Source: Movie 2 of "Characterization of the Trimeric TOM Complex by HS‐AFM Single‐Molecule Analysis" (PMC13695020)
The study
The authors purify the TOM complex, the entry gate for mitochondrial proteins, from budding yeast overexpressing its subunits (Tom40-Strep-tag II, Tom22-10×His, Tom20, Tom7, Tom6, Tom5) and image single particles in detergent buffer to examine their subunit organisation and structural properties.

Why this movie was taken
It is one of several recordings of single TOM particles under repeated scanning, here with substrate protein added to the liquid (the substrate described in the paper is pSu9-DHFR). Particles lie on APTES-coated mica, probably with the cytosolic side up, and are tapped by the tip at room temperature. There are no cells and no fluorescence: colour is height, from black (0) to white (10 nm). Single panel, no outlines in the frames shown. Scale bar 10 nm; printed clock 0.0 to 7.7 s. The related figure gives 6.67 frames per second and a 75 × 52 nm scan; the movie seems to be cropped, and some file frames are repeats.

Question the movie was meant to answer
Do the shape, height and integrity of a TOM particle stay the same or change during repeated scanning with substrate present, and if so how?

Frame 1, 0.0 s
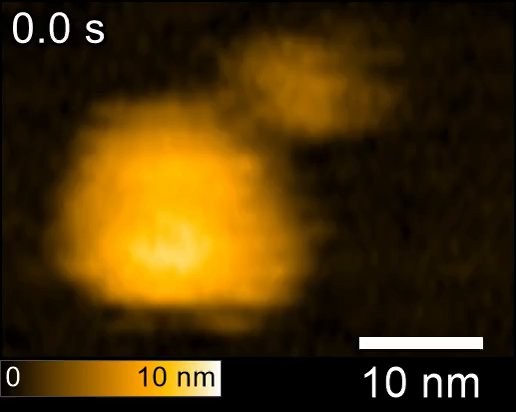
The TOM complex is the main entry gate for proteins imported into mitochondria. In the yeast complex, known from other work, Tom40 β-barrels form the channels, Tom22 helices tie barrels together, and Tom5, Tom6 and Tom7 stabilise the assembly. Tom20 and the cytosolic part of Tom22 recognise presequences and pass them to the pore. Here detergent replaces the membrane, and the substrate, probably pSu9-DHFR, has a presequence that TOM can bind, but there is no TIM23 or membrane potential to pull it through. The recording therefore tests whether a particle keeps its assembly under tapping with substrate present, rather than import itself.

At the start the main particle is a single compact assembly about 20 nm across, inflated somewhat by tip width and perhaps by its detergent belt. Its broad body stands roughly 6–7 nm high and rises off-centre to a peak near 8–9 nm, which may be receptor domains of Tom22 or Tom20, or bound substrate; height alone cannot say. No separate pores or barrels are resolved, so the number of Tom40 copies remains open. A lower body, about 4 nm high, lies beside it. It could be substrate, a detached subunit, a smaller TOM fragment or detergent, and its origin predates this frame.

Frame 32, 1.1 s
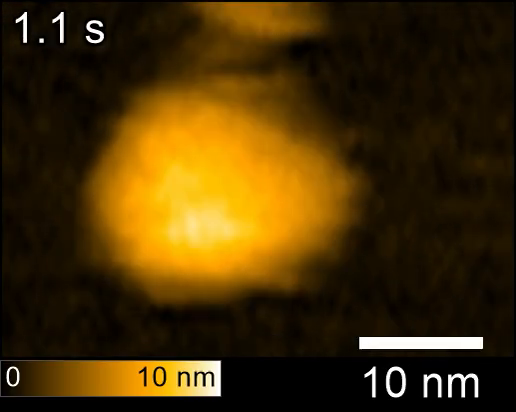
The smaller body moves freely beside the TOM particle, and by 1.1 s the particle has gained height on that flank, but the two are not clearly the same material. By 0.3 s a clear gap separates them, so they were not firmly linked at that point. The small body comes back alongside by 0.6 s, breaks into streaks at 0.8 s, and by 0.9 s a low shoulder sits against TOM on that side. At 1.1 s the shoulder has blended into a broader flank about 6 nm high, while the 8–9 nm peak persists: the main assembly keeps its core but gains an asymmetric outline.

Docking of the whole neighbour fits poorly. The extra flank amounts to roughly a third to a half of the neighbour's apparent volume, while a body of similar height, about 4 nm, stands at the field's edge by 1.1 s, with a streak between it and the particle at 0.9 s that suggests movement during the scan. Probably the neighbour hopped away, perhaps leaving a part behind; otherwise the flank is TOM itself rearranging, or a newcomer took the edge position. The TOM particle also shifts nearly 3 nm toward where the neighbour stood between 0.6 and 1.1 s, so contact, tip pushing or drift may have helped change its outline.

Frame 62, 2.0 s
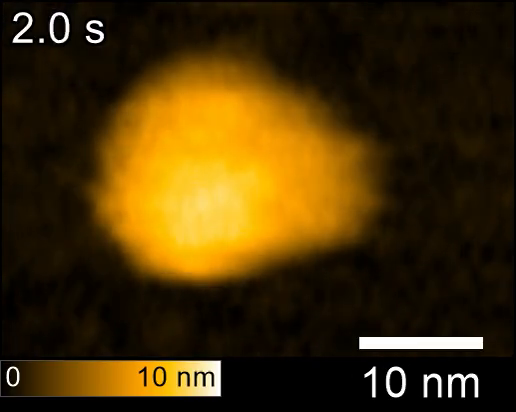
The TOM particle holds together as one continuous assembly through nearly a second of further tapping, keeping a tall core about 8–9 nm high with a lower lobe of roughly 5–6 nm on one side. The lobe never separates, so whatever forms it is held more firmly than the mobile neighbour seen at the start. That fits docked substrate or a TOM fragment, but equally part of TOM itself that has shifted or become exposed. Its edge is ragged from line to line around 1.4 s and smoother by 2.0 s, perhaps because it is flexible and then settles.

The other body is still at the field's edge at 1.2 s and gone by 1.4 s, probably diffusing or being pushed out of view, so any contact with TOM was brief. The core's summit flickers, sharpest at 1.4 s and broader by 2.0 s. Mobile receptor domains could do this, as could tip–sample variation; there is no lasting loss of height to suggest disassembly.

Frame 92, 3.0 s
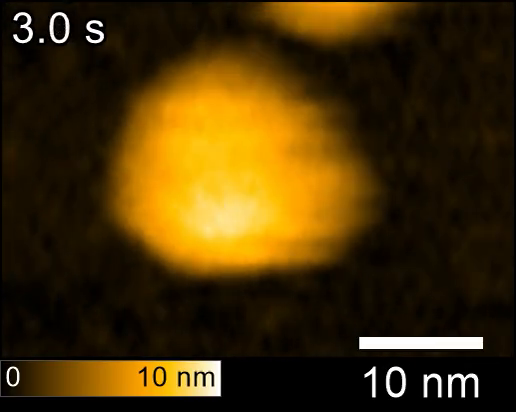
The TOM particle stays in one piece but becomes more compact. Its tall core edges about 1–1.5 nm toward the side lobe while the lobe's outer tip barely moves, and the notch below the lobe fills in, so the pear-like outline becomes a rounded triangle by 3.0 s. A flexibly attached domain, TOM fragment or bound substrate could swing against the core this way, though the shift is small enough that tip dragging could contribute. The lobe's edge is ragged again at 2.1, 2.7 and 3.0 s, so my suggestion that it had settled now looks premature; it probably remains mobile.

The summit keeps its 8–9 nm height apart from flicker, with no sign of subunit loss.

From about 2.6 s another body edges into view, unlike the earlier abrupt hops. The core makes no matching move, so simple stage drift does not explain it. A gap remains at 3.0 s: the two are close but not docked, and its identity is unknown.

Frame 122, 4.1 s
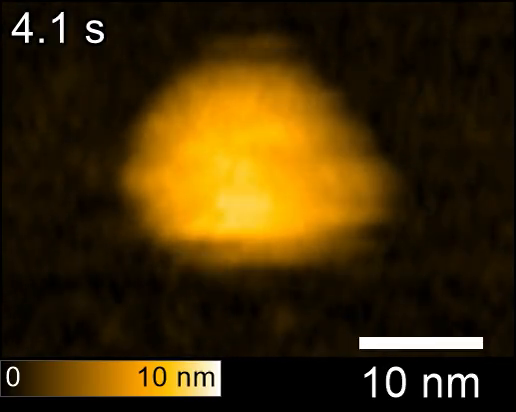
The TOM particle flexes without coming apart, while its overall compaction continues. Its side lobe folds into the body, leaving a nearly round outline by 3.3–3.6 s, then juts out again at 3.8–3.9 s with a notch above it, and by 4.1 s the notch has mostly filled to give a triangle again. The lobe re-emerges at about the same flank within half a second, which favours a tethered element, such as a mobile TOM domain, a fragment or bound substrate, over a body that left and was replaced. It returns much smaller than it was near 2 s, however: the particle's footprint keeps shrinking, from about 280 nm² then to 260 at 3.0 s and 240–250 by 3.9–4.1 s. So most of the lobe has either packed against the core or been lost, and only its tip still moves. Tip pushing could drive some of this motion.

The broad 9 nm summit narrows and drops to nearly 8 nm by 3.6 s, partly recovers at 3.8–3.9 s, then dips again, so loss of a tall domain is not established. Low fringes at two edges at 4.1 s follow the scan lines, and could be loose peripheral material or a brief tracking fault. The neighbour retreats out of view by 3.5 s without visibly docking.

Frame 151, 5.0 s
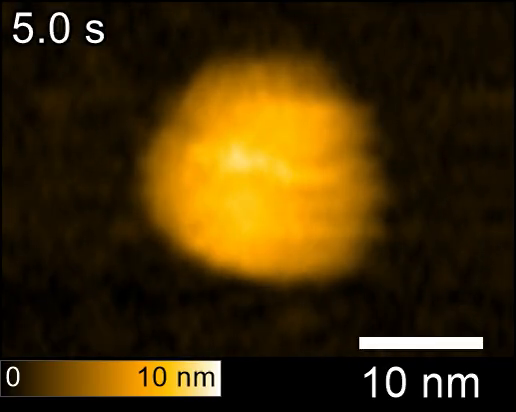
The TOM particle rearranges its upper surface while staying whole. Its highest point was near one edge at 4.1–4.2 s. A second high spot appears closer to the middle, the two coexist at 4.4 s, and from 4.5 s the central one dominates as a narrow, roughly 9 nm ridge that changes tilt from scan to scan. This handover spans about 4 nm while the nearby edge spreads about 1 nm the other way, so drift of the whole particle does not explain it. Mobile receptor domains of Tom22 or Tom20, or bound substrate, could reposition like this; slight tilting of the assembly or tip pushing could too. The recovered height argues against loss of a tall domain.

The side lobe folds in at 4.5 s, reappears at 4.7–4.8 s and merges into a broad, ragged flank by 5.0 s, supporting a tethered, mobile element. The lower fringe lasted through 4.4 s before that edge filled out, making a single tracking fault less likely there. No neighbour is in view, so this flexing needs no visible partner alongside.

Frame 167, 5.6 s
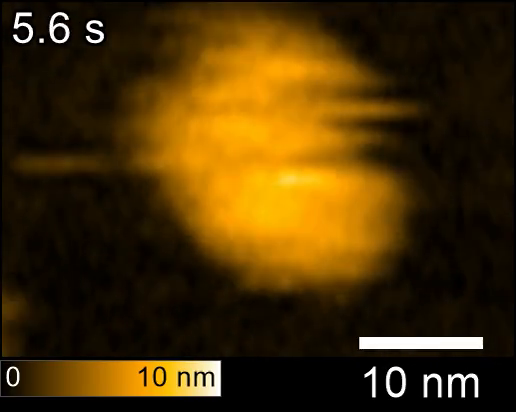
The TOM particle loosens and starts to look two-part, its largest shape change so far, though its parts remain joined. Until 5.1 s it is a compact dome. By 5.3 s one flank frays, and by 5.6 s a notch cuts in there, between a compact lobe about 7–8 nm high and a lower, rougher portion of roughly 6 nm. That rougher portion reaches 3–4 nm beyond the former edge while the opposite end barely moves, so the assembly lengthens rather than simply drifting. The summit shrinks to a short ridge beside the notch.

Partial opening between TOM modules could look like this, as could unfolding of a mobile domain or bound substrate, or spreading detergent. However, the two portions are offset along the scan direction, so a particle that slipped or rocked mid-scan could mimic a split. Thin streaks beyond both flanks suggest loose material or brief tracking errors, not identifiable subunits. A low body enters at the field's edge by 5.6 s, without contact.

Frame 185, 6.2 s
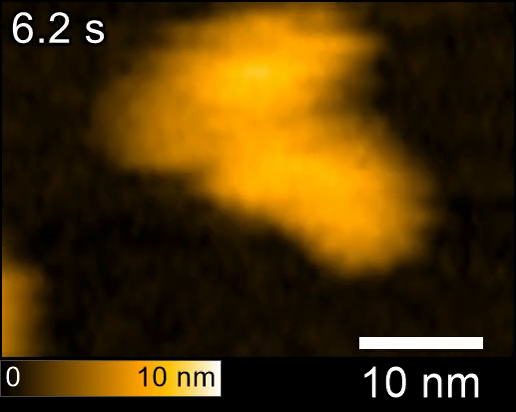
The TOM particle opens further and holds its new form, becoming a bent, elongated assembly whose lobes stay connected. The notch deepens by 5.8 s, giving a C-like outline. From 5.9 s the opposite flank recedes too, leaving only a low fringe there at 6.1 s and bare mica at 6.2 s, with a waist about 9–10 nm wide. Because the two-part form recurs in successive scans, one mid-scan slip, which I allowed at 5.6 s, is now unlikely.

Opening costs height: both portions are only about 7 nm at 5.8 s, against 8–9 nm for the compact body. By 6.2 s the arm is about 7.5 nm and the summit, close to 8 nm, now sits on the other portion, beside a lower shoulder. The parts remain far taller than loose chain, so modules separating around a linkage fits better than wholesale unfolding, and stacked or tilted parts settling toward the mica could explain the lowered peak. Tom40 modules hinging at Tom22 contacts is a plausible guess, but no barrels are resolved, and bound substrate or repeated tip pushing could contribute. The neighbour edges slowly into view, always across a clear gap, so contact with it is not needed for the opening.

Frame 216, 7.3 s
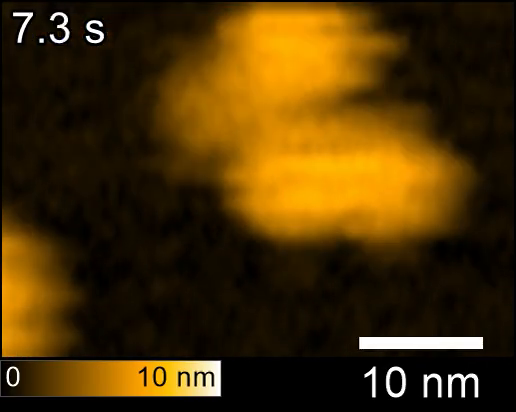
The TOM particle now behaves as two unequally mobile parts: one stays a compact lobe about 7–7.5 nm high that moves only 2–3 nm, while the other swings away and comes back. The mobile part still stands tall at 6.4 s, loses height at 6.5 s, and by 6.7 s is a low smear, probably because it moves faster than the scan can follow. By 6.8 s it is compact again, displaced roughly 9 nm sideways and joined only by a narrow neck about 5 nm high, which falls to about 4 nm at 7.0 s. By 7.3 s it is back, broadly in contact, about 7 nm high, with a low shoulder on one side.

So the form I described as held at 6.2 s was only transient. Recovered height argues against unfolding, and the return suggests a flexible tether, perhaps Tom22-mediated contacts between TOM modules. Some low material bridges the parts in every scan, though brief detachment and re-sticking between scan lines remains possible. Tip forces probably contribute, and a substrate effect cannot be separated. The neighbour edges further into view across a clear gap, by about the same 2 nm and in the same direction as the compact lobe, which suggests shared drift or tip dragging rather than an approach.

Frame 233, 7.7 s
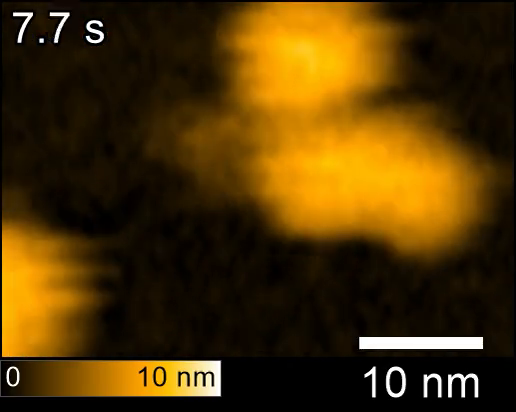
The TOM particle ends the recording as two distinct lobes that still touch, so the contact regained by 7.3 s does not restore one compact body. The low shoulder shrinks at 7.4 s, breaks into a ragged fringe at 7.6 s and is only about 2–3 nm high by 7.7 s. Meanwhile one lobe becomes rounder and rises from about 7 to 8 nm, while the other keeps its elongated form, roughly 17 by 10 nm and 7–7.5 nm high. A lower bridge, about 5 nm high, still spans the cleft between them.

Loose material folding into the taller lobe would fit, but it could also have left or been moving too fast to image. Two tall, linked lobes suit TOM modules on a flexible connection better than flattening or unfolding. Their unequal sizes suit a Tom40 dimer joined to a single module, since in Neurospora the core dimer is about 13 by 10 nm before any tip broadening (PMC10450662), but no pore shows which it is. Both lobes and the neighbour shift about 2 nm the same way, so they are probably drifting or being dragged together; the neighbour looks taller because more of it enters view, still across bare mica.

Over 7.7 s, then, TOM changed shape greatly without visibly complete or lasting separation; this movie alone cannot assign that to substrate rather than tapping.

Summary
TOM is the entry gate for mitochondrial proteins. From other work, Tom40 forms its channels, Tom22 links them, small Toms stabilise them, and Tom20 and Tom22 bind presequences; dimers, trimers and tetramers are all reported (PMC9052162). Detergent replaces the membrane here, so the movie tests the assembly's flexibility and integrity, not import.

The particle begins as a compact body about 20 nm across, peaking at 8–9 nm (0.0 s). A low, mobile neighbour meets it near 0.8 s, and a side lobe appears by 1.1 s, though a similar body then stands at the field's edge, so docking is uncertain. The lobe flexes but mostly merges with the core or is lost by 4.5 s, as the particle shortens from about 22 to 18 nm. The high point shifts about 4 nm between 4.2 and 4.5 s. From 5.3 s a flank frays and notches, giving a bent, two-part form by 6.2 s. One part then blurs, reappears about 9 nm aside on a narrow neck (6.8 s), and returns by 7.3 s. Two tall lobes remain linked at 7.7 s, one cut off by the field edge. Mobile TOM modules on a flexible connection fit best, but no subunit is identified.

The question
Shape clearly changes. It fluctuates around an increasingly compact form until about 5.1 s, then opens into linked lobes (5.6, 6.2, 6.8 and 7.7 s). Height changes with it: the peak stays at 8–9.5 nm until 5.0 s, falls to about 7 nm at 5.8 s, and afterwards lies between 7 and 8 nm. Individual parts dip lower, notably at 6.5–6.7 s. Integrity weakens: compactness is lost, but complete, lasting separation is not seen. Brief detachment near 6.7–7.0 s, and loss of loose material by 7.7 s, cannot be excluded.

The movie answers clearly for shape and height, partly for integrity. It cannot show whether substrate causes the opening, because tapping occurs throughout. Companion recordings captioned as trimers dissociating into a dimer and a monomer, with no substrate mentioned, show similar opening into lobes, whereas two recordings captioned as TOM meeting substrate mostly show one body. Opening therefore probably does not require substrate, though captions do not give full conditions.

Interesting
1. The mobile part swings away and returns (6.5–7.3 s), then rounds up as a lobe about 8 nm tall by 7.7 s. A tether between TOM modules, possibly involving Tom22, could explain this. Confidence in a link is moderate, in its identity low. Crosslinking Tom22–Tom40 contacts should suppress the swing; Tom6 or Tom7 loss might alter it.

2. At 7.7 s the other lobe is elongated, roughly 17 by 10 nm. Allowing for tip broadening, that suits a Tom40 dimer, about 13 by 10 nm in Neurospora (PMC10450662), and the rounder lobe could be a third module. The particle may then be a trimer partly opened into dimer and monomer, as the companion captions describe; in yeast, dimer–trimer interconversion has been reported, with porin drawing off Tom22 (PMC9052162). Confidence is moderate at best, since two adhering complexes could look alike. Mass photometry, cryo-EM of the same sample, or a sharper tip could test it.

3. The summit relocates without lasting height loss at that time (4.2–4.5 s), suggesting mobile receptor domains or bound substrate. Confidence in the relocation is fairly high, in its cause low. Compare particles lacking Tom20 or the Tom22 cytosolic domain, with and without presequence-bearing substrate, at several tapping forces.

